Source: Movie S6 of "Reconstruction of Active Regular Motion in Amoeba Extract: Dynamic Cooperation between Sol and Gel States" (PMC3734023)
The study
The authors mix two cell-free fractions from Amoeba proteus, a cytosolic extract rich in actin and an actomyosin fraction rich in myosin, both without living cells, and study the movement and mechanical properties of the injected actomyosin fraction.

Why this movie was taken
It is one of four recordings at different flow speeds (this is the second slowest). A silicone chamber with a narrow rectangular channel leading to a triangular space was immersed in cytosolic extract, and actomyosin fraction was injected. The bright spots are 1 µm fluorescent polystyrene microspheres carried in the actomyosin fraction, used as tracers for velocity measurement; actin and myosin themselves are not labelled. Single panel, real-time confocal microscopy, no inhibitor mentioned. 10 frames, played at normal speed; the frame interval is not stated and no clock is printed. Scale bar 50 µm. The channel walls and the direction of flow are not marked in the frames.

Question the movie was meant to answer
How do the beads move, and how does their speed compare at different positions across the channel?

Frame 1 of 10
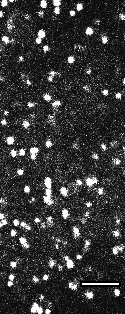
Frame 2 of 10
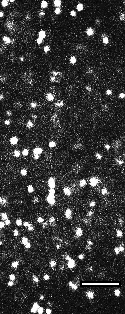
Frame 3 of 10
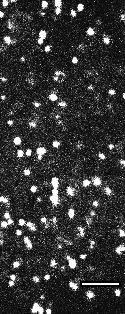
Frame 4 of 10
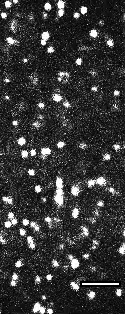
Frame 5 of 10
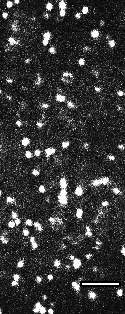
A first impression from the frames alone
The actomyosin fraction flows with a blunt core that moves almost as a block. Seen: in undisturbed intervals, beads over the central 120-150 µm advance nearly equally, about 4.5-6 µm. Beads near the two sides advance about 0.5-2 µm, and the speed change is concentrated in shoulders about 60-90 µm wide. My earlier comparison found that a plain parabola fits less well than a flat core between slow bands. Known: yield-stress gels and shear-thinning fluids give blunt profiles in channels. Inference: an unlabelled actin network could keep the core together, with shear limited to its flanks, loosely like sol and gel zones in an intact amoeba. The profile appears with no cell or membrane, and nothing seen requires myosin contraction.

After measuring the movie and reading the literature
Slow-sided flow in amoeba extract, block unproven
In this recording, beads in amoeba extract move fast in the middle and slowly at both sides with the change concentrated between, as the paper already plots, but the middle is not shown to move as a solid block.

The decisive tests cannot be run: no Newtonian control, actin disruption, labelled actin, wall position or bead depth was found for this channel. Nothing here tests why the flow has its shape. What follows is about shape only.

The fast middle and slow sides are real in this recording. Beads advance about 5 µm per frame in the centre and about 1 µm at the margins. The shoulders are steeper than the margins in 9 of 9 intervals on both sides, and the difference excludes zero on both sides when whole tracks are resampled. A single parabola wins 0 of 60 resamplings. A near whole-field jump in interval 3 was left out of the profile fits and does not make the pattern.

The claim that the core moves almost as a block is not established. Curved-core models win 45 of 60 resamplings and the flat core 15. A plug free to choose its size shrinks to 12 µm half-width. The 24 central tracks alone fit either shape, and a simulation shows that the data separate the two only moderately. In favour of the first reader, the slope over the central 130 µm is indistinguishable from zero, and the faster Movie S7 prefers a flat core in 45 of 60 resamplings; Movies S5 and S8 do not.

A simple yield-stress fluid shears most at its wall. Here the margins shear less than the shoulders, so a plug alone would not be enough: a slip zone, shear band or side layer is also needed. The step is sharpest in the two fastest flows. Two results count against a neat story. The slowest flow, called Hagen-Poiseuille in the paper, also prefers slow floors over one parabola, and a few slow beads lie inside the fast core (1 of 24 tracks here, 4 of 33 in S7, 4 of 20 in S8), which suggests that depths are mixed.

The paper already has this. Fig 4B draws the split profile for this flow with a two-peaked histogram, Fig S5 shows the trajectories, and Fig S6 sketches a gel core riding between thin sol-like layers. The text names slipping interfaces and shear banding. The first reader's picture is therefore a rediscovery, with the flatness overstated. What remains is whether the core is flat or curved, and depth-resolved velocities with marked walls and a matched Newtonian fluid would answer it.

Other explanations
1. Block-like gel core (the finding): about 20%. For: 15 of 60 bootstraps, central slope includes zero, flat core preferred in S7 (45 of 60). Against: curved core preferred here (45 of 60); plug half-width shrinks to 12 µm. A simple homogeneous yield-stress or shear-thinning fluid shears hardest at the wall (established mechanics); here the margins are sheared less than the shoulders, so a plug would also need separate wall layers.
2. Channel geometry, unequal mixing or mixed bead depth: about 17%. For: depth absent from the Methods passages read; walls unmarked; slow tracks within the core; S5 also shows a floor. A Newtonian duct with slip is competitive (-133.0), but only with its wall at 168 µm, inside the view, so it is a split flow in effect. Against: a no-slip Newtonian duct (-107.1) is no better than a parabola (-110.6); the step is much sharper in the faster movies.
3. Tracking or timing artefact: about 3%. The pattern holds in 9 of 9 intervals with or without the jump, and the tracker recovers the published order of speeds in 4 of 4 movies.
A lateral layer of mixed-in extract could underlie the best explanation or rivals 1 and 2; it cannot be separated without labelled proteins.

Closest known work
PMC3734023 (opened; source): same movie, profile and gel-core-with-slip-layers idea. Left over: only whether the core is flat rather than curved, which this movie does not settle. 
PMC4690613 (opened): Nitella streaming. It reports that a flat profile was the accepted view but measures a clear gradient; it is a living plant cell driven by motors near a wall, so a different system. My first draft took only its opening sentence and misstated this. 
Not opened, search results only: PMC6473764 (shear banding in polymer contraction flow), PMC12854278 (filaments and consistency in Amoeba proteus). Ref. 26 (F-actin shear banding) is cited by the source; the searches did not return it and it was not read.

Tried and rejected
Single whole-width parabola: rejected (0 of 60 bootstraps). No-slip Newtonian duct: no better than the parabola. Central curvature alone: too few tracks (24). Flat-against-curved power check: moderate separation only. Clean absence in the slowest movie: not found, S5 also prefers a floor. First row-wise correlation script failed and was replaced by per-bead matching.

